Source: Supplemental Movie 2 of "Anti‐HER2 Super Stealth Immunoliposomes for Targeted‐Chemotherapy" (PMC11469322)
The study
The authors make PEG-coated liposomes for the drug doxorubicin and compare three kinds in cultured cells, zebrafish and rodents: untargeted (SL), targeted with trastuzumab Fab' fragments anchored by one phospholipid (SIL), and targeted with Fab' on PEG anchored by two phospholipids (SSIL2). The Fab' binds HER2.

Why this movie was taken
It is one of three live confocal movies of liposomes with living HER2-positive human ovarian cancer cells (LINTERNA SK-OV-3). The cells are green fluorescent; the liposomes are stained with DiD (red). The caption does not name the formulation; by the order in which the three are usually listed it may be SIL, but this is unsure. Whether these liposomes carried doxorubicin is not stated. Single panel, 40x objective; no scale bar. The printed clock runs from 00:00 to 23:00, read as hours:minutes because the methods give 24 h of imaging; 346 frames, so about 4 min apart if evenly spaced.

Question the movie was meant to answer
Do the liposomes associate with or enter the cells, how soon, and where?

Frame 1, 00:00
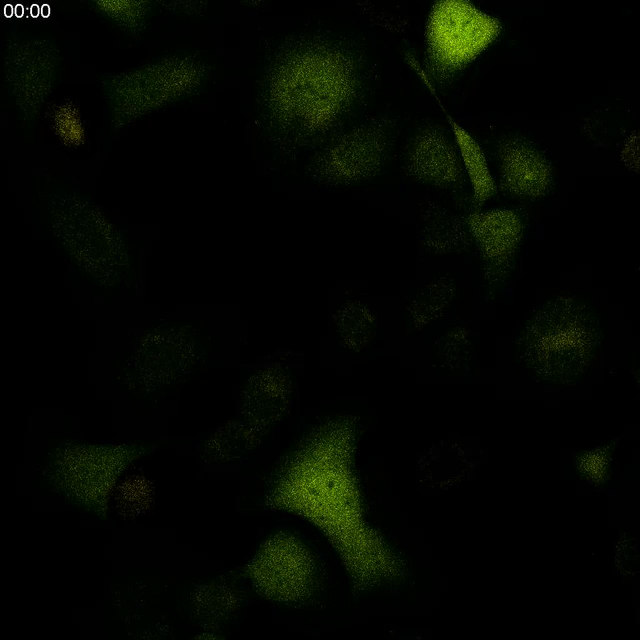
These are living SK-OV-3 ovarian cancer cells, which carry abundant HER2, a receptor tyrosine kinase, on their plasma membrane. Most studies find that HER2 resists endocytosis and that trastuzumab taken up with it is recycled (PMC7520337), although one study of ruffled breast cancer cells found sustained uptake without recycling (PMC6722142); a bound particle may therefore stay at the membrane for some time. Trastuzumab Fab' on a liposome should hold it to HER2, and several Fab' per particle could cluster receptors and promote uptake. Untargeted PEG-coated liposomes should stick much less, and which type was used here is uncertain. DiD reports the liposome's lipid, not its drug cargo, so the test is whether DiD gathers at cell edges, then in vesicles.

At the start, the cells show no clear liposome binding or uptake. Their fluorescent label is diffuse and varies widely between cells, from bright spread ones to barely visible neighbours, probably through uneven expression. Small dark spots in the brightest cells are probably nucleoli or vesicles that exclude it. DiD-channel signal is only faint grain, without continuous membrane rims or distinct puncta. It is relatively stronger in a few small, compact cells, perhaps from autofluorescence or early dye association in unhealthy cells, and a weak ring marks one nearly unlabelled cell. This is the baseline for later accumulation.

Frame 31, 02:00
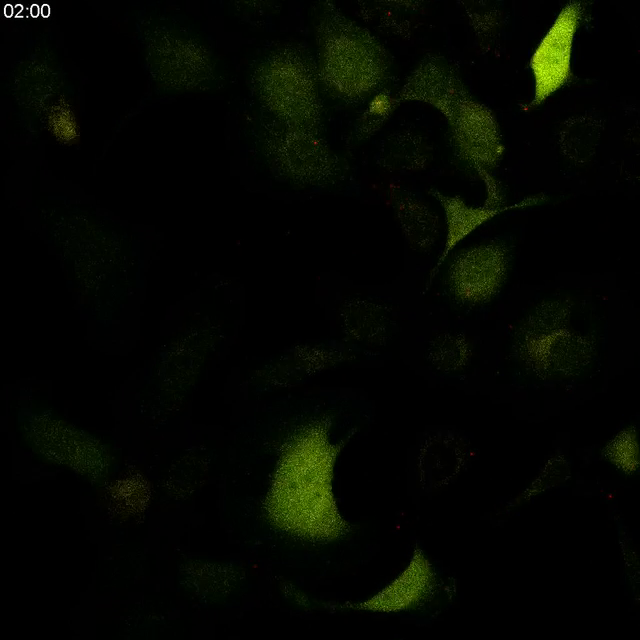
Liposomes are beginning to associate with the cells, but only sparsely. Isolated DiD specks in the first minutes each last one frame, as drifting particles would. The first punctum that persists appears at about 00:24 between a barely labelled cell and its spindle-shaped neighbour, and stays at that margin through 00:56. By 01:20 to 01:40 several gather in the same gap, and by 02:00 single puncta are scattered more widely, mostly at cell margins or over dim cells. Persistence in one area suggests attachment rather than free drift, probably as small liposome clusters on membrane or in early endosomes; one optical section cannot separate these. No cell has a continuous DiD rim, so surface HER2 is far from visibly coated.

The cells stay healthy enough to divide and crawl. One large, spread cell rounds up by 00:40, its label brightening as the cytoplasm becomes compact, then splits into two daughters by 01:16 that flatten side by side by 02:00. Nearby, a spindle-shaped cell shortens and sends out several protrusions. Such movement also carries membrane past particles, increasing chance contacts.

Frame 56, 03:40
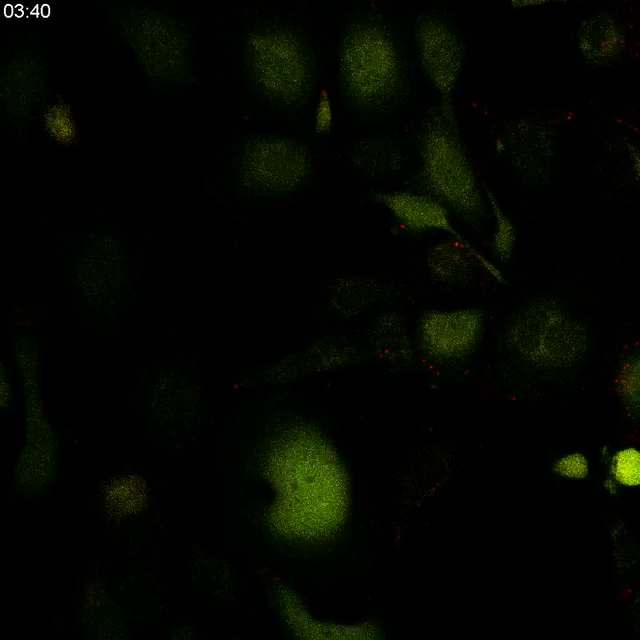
Liposome association is increasing and becoming coupled to cell movement. The clearest case is the barely labelled cell beside the spindle-shaped one. From about 02:16 to 02:48, DiD puncta line a thin strand behind it; by 03:08 they are packed at its near end, and by 03:24 several lie over or along the cell body. The cell is probably retracting a trailing process and drawing attached liposomes along with it, which strengthens the case for attachment over free drift. Retrograde membrane flow or transport in endosomes could also contribute, and one optical section cannot show whether the puncta are inside.

By 03:40 puncta also cluster along other cell margins and around a cell newly in view at the field's edge, still without continuous rims. The brightest large cell remains nearly free of them, so loading is uneven. Near the recent daughters, another cell's long arm thins and withdraws between 02:36 and 02:56, leaving its bright tip behind as a separate fragment. At the field's edge, a bright spindle-shaped cell contracts into a small rounded one by 03:40, while a second, larger and brighter round cell crawls in beside it behind a lacy lamella. They are separate cells, so this is not a division.

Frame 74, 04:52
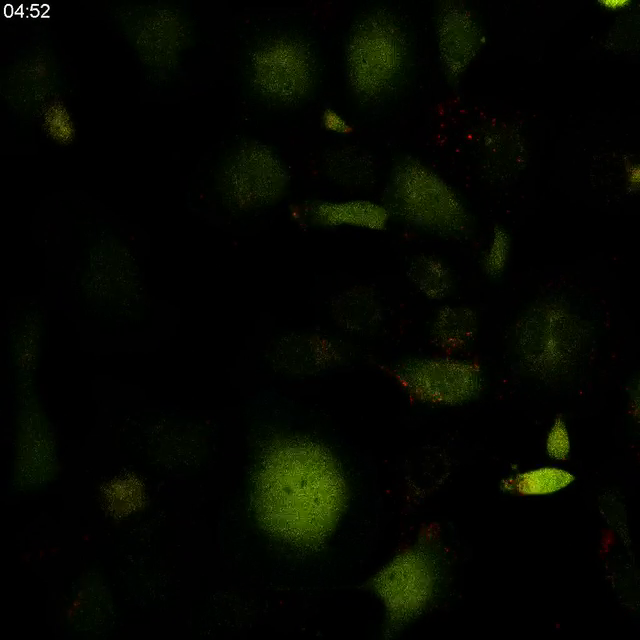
Cells are gathering more liposomes, now as clusters rather than single particles, and the loading follows cell polarity. The polygonal cell near the centre crawls over ground where DiD puncta lay beside it at 03:40; from 04:16 they collect along its advancing margin, and by 04:52 some lie within its outline. The spindle-shaped cell withdraws its long process by 03:52, then extends the opposite way with puncta at its new tip by 04:40. Ruffling lamellae probably sweep up particles, and rearward membrane flow or endosomal transport could then concentrate them near the cell body.

The very bright cell that entered at the field's edge spreads from 03:48, pulls its whole body in by 04:36, and carries puncta at the base of its lacy leading lamella. Its smaller neighbour stays contracted until about 04:40, then lengthens again, so neither is dying. Scattered puncta have also multiplied beside a dim cell, perhaps on its thin lamella. The brightest large cell still shows almost none, and no cell has a continuous rim. Internalisation is plausible, but not yet proven.

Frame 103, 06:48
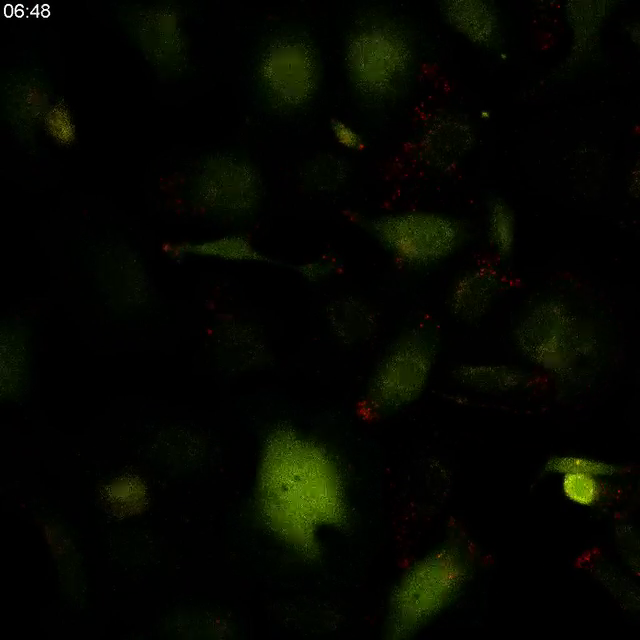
The cells now carry liposomes as larger clusters that travel with them, making firm attachment or uptake more likely than chance contact. The polygonal cell elongates and shifts slightly while its scattered DiD puncta draw together by 06:28 into a compact patch at one pole. Membrane flow, retraction of a process, or endosomal gathering could each do this. Nearby, two dim cells pass each other, each keeping its puncta; in one, these lie along its flank at 05:56 and lead it by 06:28. The spindle-shaped cell stretches again, with puncta at both ends.

Puncta have multiplied around the dim cell that collected them earlier, probably over its thin, poorly labelled lamella. The bright crawling cell shows several puncta within its outline at 05:52, but they could lie above or below it. One of that bright pair has rounded by 06:48 without visible division or death. The brightest large cell develops a dark notch with little DiD. Faint label continues around and beyond it, so its bright part is probably only the thick central body and the notch a vacuole or fold at its margin, not a retracted edge. Continuous HER2-like rims remain absent.

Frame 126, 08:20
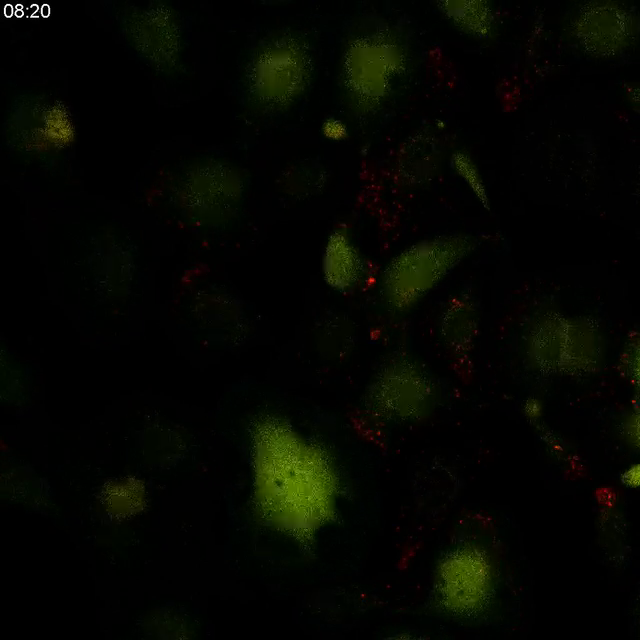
The cells now carry DiD as coherent patches that move with them over long distances, favouring firmly bound or internalised liposomes. The dim elongated cell turns and stretches from 07:36, its patch leading, while its opposite end narrows to a small bulb by 08:20. In another dim cell nearer the field's edge, puncta form an arc beside the visible body at 07:36, then condense into a compact mass ahead of it by 08:20. Endosomes gathering near the nucleus and microtubule-organising centre could explain this, if the visible body is only the thick nuclear region, but surface clustering remains possible.

The spindle-shaped cell pulls in its long process from 07:20 and shifts its body toward the puncta-bearing end, shortening to an oval by 08:20. The polygonal cell's patch instead loosens, so such gathering is reversible. The bright rounded cell respreads by 07:20, so its rounding was transient. The brightest large cell's dark notch changes shape and others appear beside it, all within its faint surround, and DiD over its bright body remains undetected.

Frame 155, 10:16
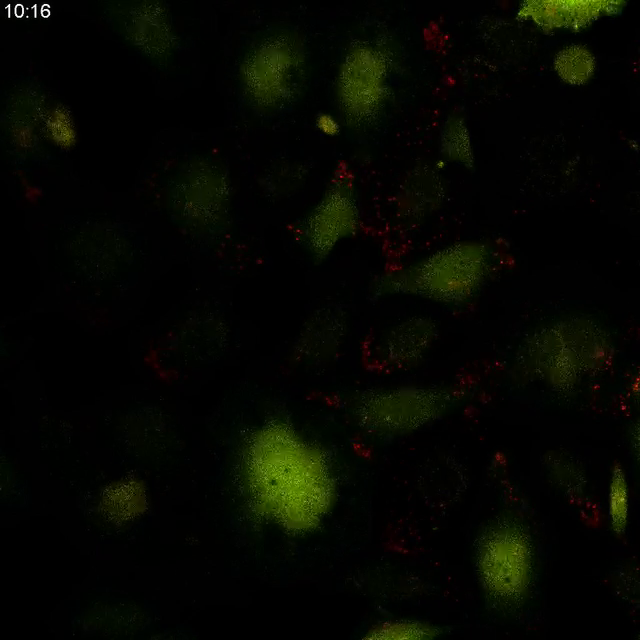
The cells continue to polarise and crawl, and liposomes increasingly gather in arcs beside the cell bodies, as expected if DiD-loaded endosomes collect near the nucleus. The small dim cell beside the polygonal one shifts sideways while its puncta, below the body at 09:00, regroup by 09:56 into a crescent on its advancing side. In another dim cell, the compact mass seen at 08:20 reopens into a cap over the body by 08:40, so such clusters stay dynamic. Surface-bound clusters remain possible.

The elongated dim cell draws in its tail bulb and becomes oval by 09:08, its puncta still ahead. A large round DiD mass lies against it at 09:20 only and is gone four minutes later, so it is probably a drifting aggregate or debris rather than uptake. Below it, a bright cell that had rounded tapers again from 09:32, with puncta running to its thin tip, and the formerly spindle-shaped cell respreads with puncta at its corners. A spread cell near the field's edge rounds by 09:56 as a bright neighbour arrives; mitosis or detachment could explain it. The brightest large cell remains DiD-poor.

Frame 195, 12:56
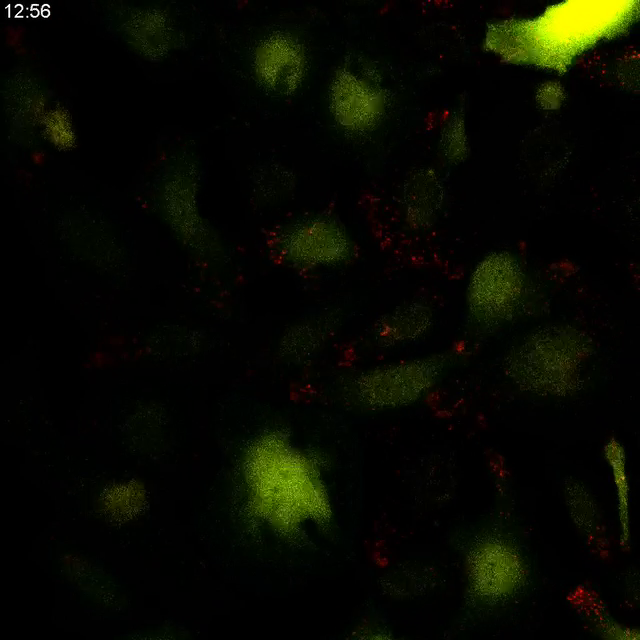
The cells keep reshaping and carry their liposomes with them, so DiD position tracks each cell's changing polarity. The formerly spindle-shaped cell holds puncta at its upper pole. From 10:32 that pole meets the bright fragment shed at about 02:50, which stretches along it and is no longer distinct by 11:00; engulfment is likely, though the fragment could lie over the cell. The cell then withdraws this process and shortens to an oval by 12:56, with puncta now along another side. The polygonal cell, flattened lengthwise, keeps puncta at both ends. Beside a small tapered cell, a loose trail of puncta draws into one compact cluster by 12:28. The dim cell just below keeps a broad arc of puncta at a distance from its visible body, as expected if they lie in or on a thin lamella. Another dim cell's crescent rearranges, leaving a bright spot within its outline; uptake is plausible, though depth is unresolved.

The cell that rounded by 09:56 has stayed round about three hours without dividing, its area halving by about 12:20. That argues against normal mitosis; weak attachment or injury could explain it. A very bright cell spreads in beside it, too bright for its DiD to be judged. The brightest large cell's dark pockets lengthen within its faint surround, and it still shows little DiD, while a cell entering at the field's edge carries a dense patch at its tip.

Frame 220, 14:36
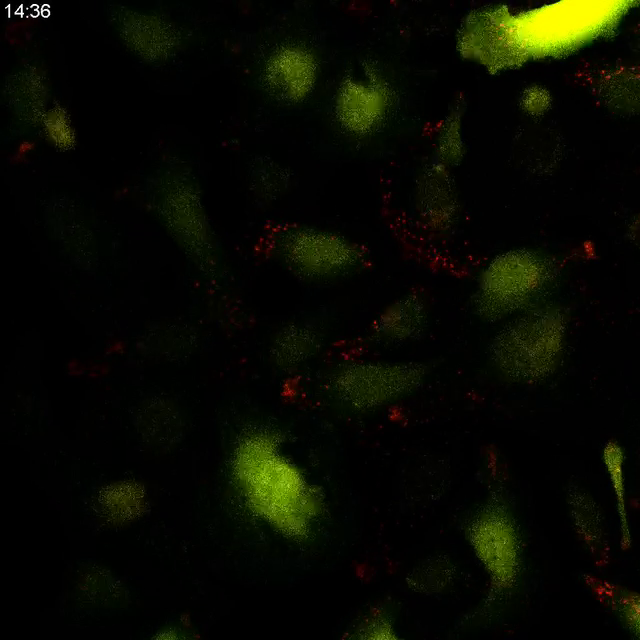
Cells are now visibly hauling liposomes along as their processes retract, which strengthens the case that DiD is firmly bound or internalised. The clearest case is the cell near the field's edge with the dense patch at its tip. Its process thins from 13:28, squeezes the puncta into a narrow rod by 14:04, then shortens, so the patch lies loosely beside the body by 14:36. Actomyosin contraction and rear detachment probably drive this recoil; either surface-bound clusters or endosomes would be dragged along. Another cell keeps a compact DiD cluster at the end of a thin strand, probably a tail or retraction fibre.

The polygonal cell, now elongated and dim, withdraws its fine process as the cluster near its tip disperses, while the patch along its lower side shifts with the body. The dim cell's broad arc sharpens into a crescent of separate puncta, still well outside its visible body.

The long-rounded cell stays round and keeps its size, again against mitosis. The dark pockets of the brightest large cell smooth out within its faint surround, and it remains DiD-poor.

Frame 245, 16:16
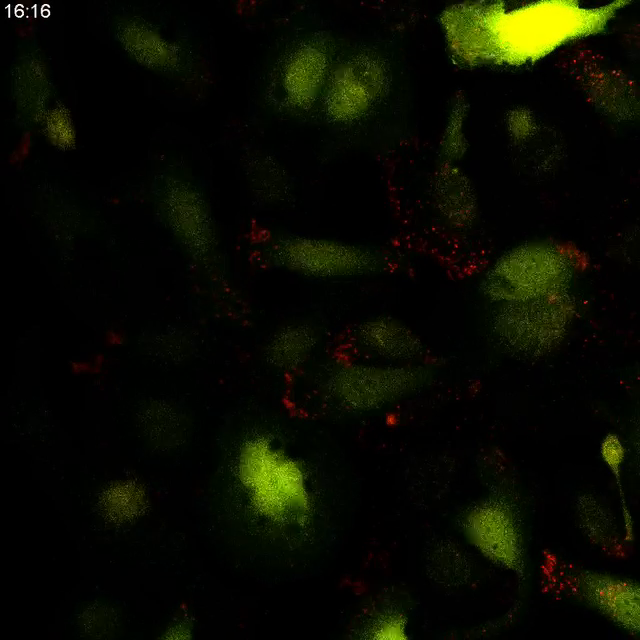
The cells keep repositioning their liposomes as processes retract and extend, and several clusters now visibly change between compact and dispersed. The DiD cluster on the thin strand stays ahead of its cell until about 15:44, then lies against the cell margin as a broad patch by 16:00; the body also shifts toward it, so tail retraction and forward spreading probably both contribute. At the field's edge, the advancing cell compacts its patch by 15:28, then spreads it as a loose cap before the body. Endosomes fanning into a lamella, or bound clusters carried on it, fit equally well.

The small tapered cell's cluster breaks up by 15:28, and the dim cell's broad arc now seems to reach that area, so which cell owns those puncta is unclear. The long-rounded cell keeps nearly the same size and brightness and lies against a dim neighbour; it is neither dividing nor breaking up, so weak attachment fits better than active dying. The brightest large cell's faint surround becomes clearer around several rounded dark voids, supporting vacuoles. The two daughters of the early division, each with a dark void, draw together until only a narrow cleft separates them.

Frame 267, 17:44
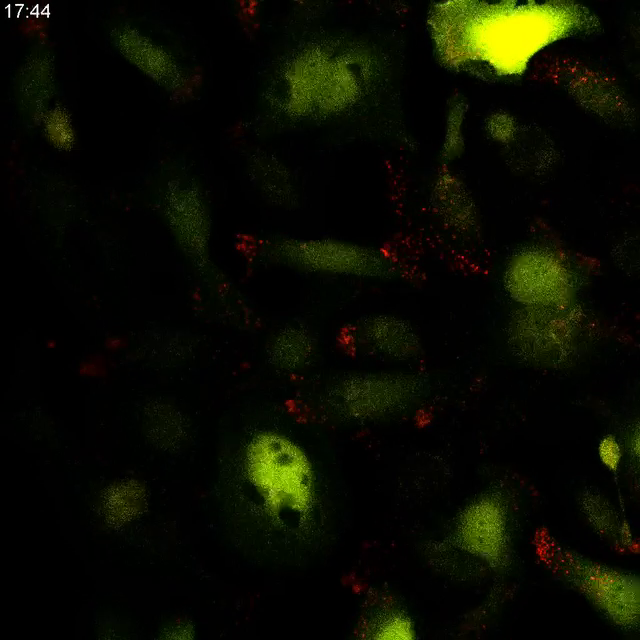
The cells keep their liposomes as mobile patches that gather, stretch and disperse, with no sign that DiD is spreading into continuous rims. The advancing cell near the field's edge now extends labelled cytoplasm into its patch, so by 17:44 puncta run along the process and pack at its tip. This shows that the patch belongs to this cell, bound or internalised. Below the dim oval cell, formerly polygonal, a compact cluster stretches into a streak by 17:00 and regathers farther along by 17:28. The dim cell's broad arc thins, while puncta concentrate near the tip of the spindle-shaped cell, again elongated, and a few overlie the dim cell's body, so ownership remains unclear.

The brightest large cell now encloses several rounded dark voids, supporting vacuoles; stress or fluid uptake could cause them, but they contain no visible DiD. Elsewhere, the cleft between the two early daughters closes by 17:16, leaving two lobes within one faint surround. Abscission may have been incomplete or the daughters may have rejoined, giving one binucleate cell, but tightly overlapping sisters are possible.

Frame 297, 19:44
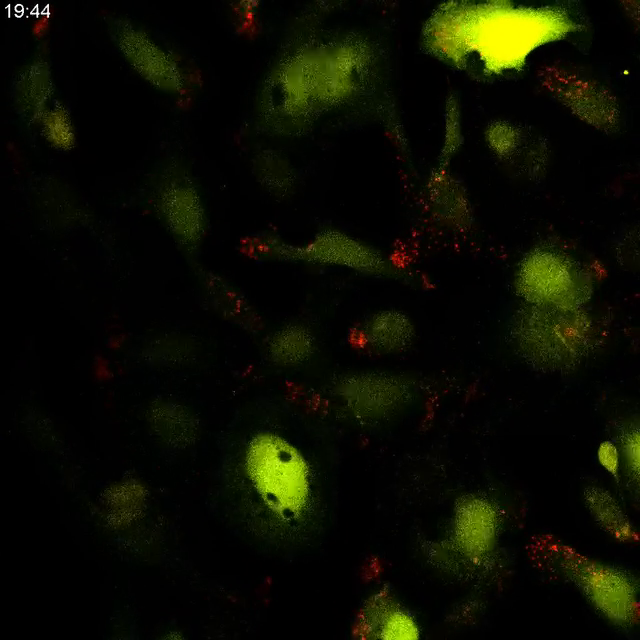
The cells are drawing scattered liposomes into compact patches, with some now close beside the cell body. The roundish dim cell at mid-field shows this best: its puncta open into a loose crescent by 18:44, then pack into one dense spot against the visible body by 19:44. Dynein-driven gathering of endosomes near the nucleus would explain this, although rearward flow of surface clusters still could.

The broad arc of the dim cell below the tapered one contracts. Its outer puncta shift toward the body while many are packed beside the spindle-shaped cell's tip from about 18:16, probably as a thin lamella retracts, and a few brighten at the dim cell's upper end. Elsewhere gathering reverses: both clusters flanking the oval cell below loosen into streaks, and the advancing cell's tip patch spreads back along its process.

The brightest large cell's voids shrink to a few small, round ones within a smooth margin, so these were probably transient vacuoles. It remains DiD-poor, and no cell shows a continuous rim.

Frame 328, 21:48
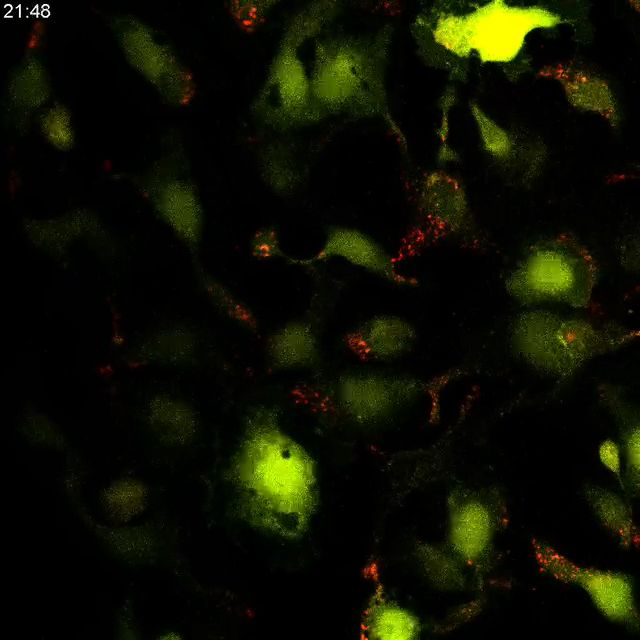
The cells now show much of their DiD lying in or on their own thin processes, so puncta that seemed to float outside the bodies do belong to cells. Faint lamellae and fine processes sharpen across the field from about 21:08, probably partly because focus drops toward the substrate, so they need not all be new.

The arc-bearing dim cell's puncta gather into a band running from its body toward the spindle-shaped cell, while others arc along the body's upper margin. This fits endosomes in a lamella close to the nucleus, but surface clusters are not excluded. The spindle-shaped cell thins one process to a thread ending in a DiD-bearing bulb, consistent with retraction. The advancing cell narrows its puncta-filled process, and the streaks beside the oval cell now follow curved processes.

After about ten hours round, the long-rounded cell lengthens from 20:20 and by 21:16 is a teardrop sending out a process. It was alive, so its rounding was neither mitosis nor death.

The brightest large cell's lower voids merge into irregular gaps by 20:24, so its smoothing was temporary; it remains DiD-poor. The cleft between the early daughters reopens within a shared surround, leaving binucleation uncertain.

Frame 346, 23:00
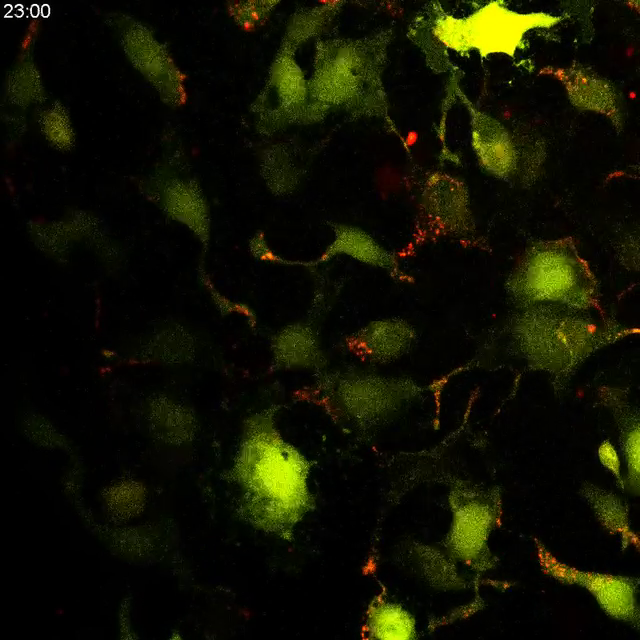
The cells end the movie with their liposomes still in motile clusters, now mostly assignable to particular lamellae and processes. The arc-bearing dim cell's DiD band draws back slightly toward its body, leaving a gap from the spindle-shaped cell, which keeps its own puncta at its tip. This supports separate ownership of the two groups. A bright cell's beaded arc narrows by 22:36 into a line along one margin, probably by edge retraction or surface clustering, though lower focus may sharpen it; it is still only a partial rim. The once-rounded cell enlarges and its process reaches its neighbours' processes, confirming recovery.

Large, smooth DiD bodies appear suddenly from 22:28; one drifts before lodging beside a process by about 22:44, more like settling aggregates or debris than endosomes. The brightest large cell and the very bright cell show ragged margins with labelled fragments outside, perhaps left by retracting lamellae, though lower focus could reveal them. The former's lower gaps close again; it stays DiD-poor.

Over 23 hours, persistent association began by about 00:24 and became widespread but uneven. Co-movement and clustering beside cell bodies make internalisation probable; without optical depth or endosome markers, it is unproven, and drug delivery is untested here.

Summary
These SK-OV-3 cells carry HER2 on their plasma membrane. Trastuzumab Fab' should tether a liposome there until the receptor is internalised, slowly and with recycling according to most other work (PMC7520337). At 00:00 the cells show no clear DiD puncta. The first persistent punctum appears at about 00:24, and by 04:52 puncta cluster along advancing margins and beside some cell bodies. From about 06:48 the cells carry coherent patches as they crawl and turn, so most of this DiD is firmly bound or internalised. Between 12:56 and 19:44 clusters repeatedly compact, stretch and disperse as processes extend and retract. Membrane flow, actomyosin contraction and endosome transport could each contribute. By 23:00 DiD lies mainly along processes, at their tips and beside cell bodies; many thin processes became visible only after about 21:08, probably partly through a focus change, and both companion movies also show more late in their runs. Loading stays uneven, without complete membrane rims. The cells keep moving: one divides by 01:20, and one that stays round from about 09:52 sends out a process again by 21:16.

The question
The movie answers this partly. Association is clear: DiD puncta are absent at 00:00, persist from about 00:24, cluster at margins by 04:52 and are widespread by 12:56. They sit at cell margins, beside bodies probably over thin lamellae, and in or on processes (17:44, 23:00). Entry is probable but unproven, because carried patches and clusters beside the body (19:44) fit endosomes or surface aggregates, and one optical section cannot separate them. The time of entry therefore cannot be given. The two companion movies help: measured the same way at frame 181 (12:00 here), Movie 1 has about a seventh of this DiD area and Movie 3 about nine times more. Binding thus differs strongly between the three movies, as expected if they run from untargeted to doubly anchored liposomes. Their formulations are not labelled, each shows one field, and matching dose and display settings are unknown, so without HER2 blocking this does not prove that HER2 caused the binding. DiD also says nothing direct about doxorubicin release.

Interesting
1. Clusters reversibly gather and disperse, for example opening by 18:44 and packing against the body by 19:44. Endosomes could be switching between dynein- and kinesin-driven transport, or surface patches could be flowing. The changes are clear; the mechanism is uncertain. Imaging Rab5 or LAMP1 in z-stacks, with dynein inhibition and a surface acid wash, would separate these.

2. The brightest large cell stays DiD-poor while dim neighbours load heavily. Its label alone is an unlikely mask, because puncta remain detectable over other bright cells, though its thick body may lift much of its volume away from them. It may have less HER2 or endocytosis. Confidence is moderate for the difference in this one cell, low for the cause. Per-cell HER2 staining and DiD measurement with spectral controls, across many cells, would test it.

3. The daughters of the early division stay neighbours, draw together and by 17:16 form two lobes within one surround; their cleft reopens by 21:48. Incomplete abscission or rejoining could make a binucleate cell, but overlapping sisters are possible. They and the brightest large cell also form dark voids, perhaps macropinosomes or stress vacuoles; those in the brightest cell contain no visible DiD. Confidence is high for the lineage, low for fusion or any liposome effect. A membrane dye, a nuclear stain, fluorescent dextran and liposome-free controls would help.

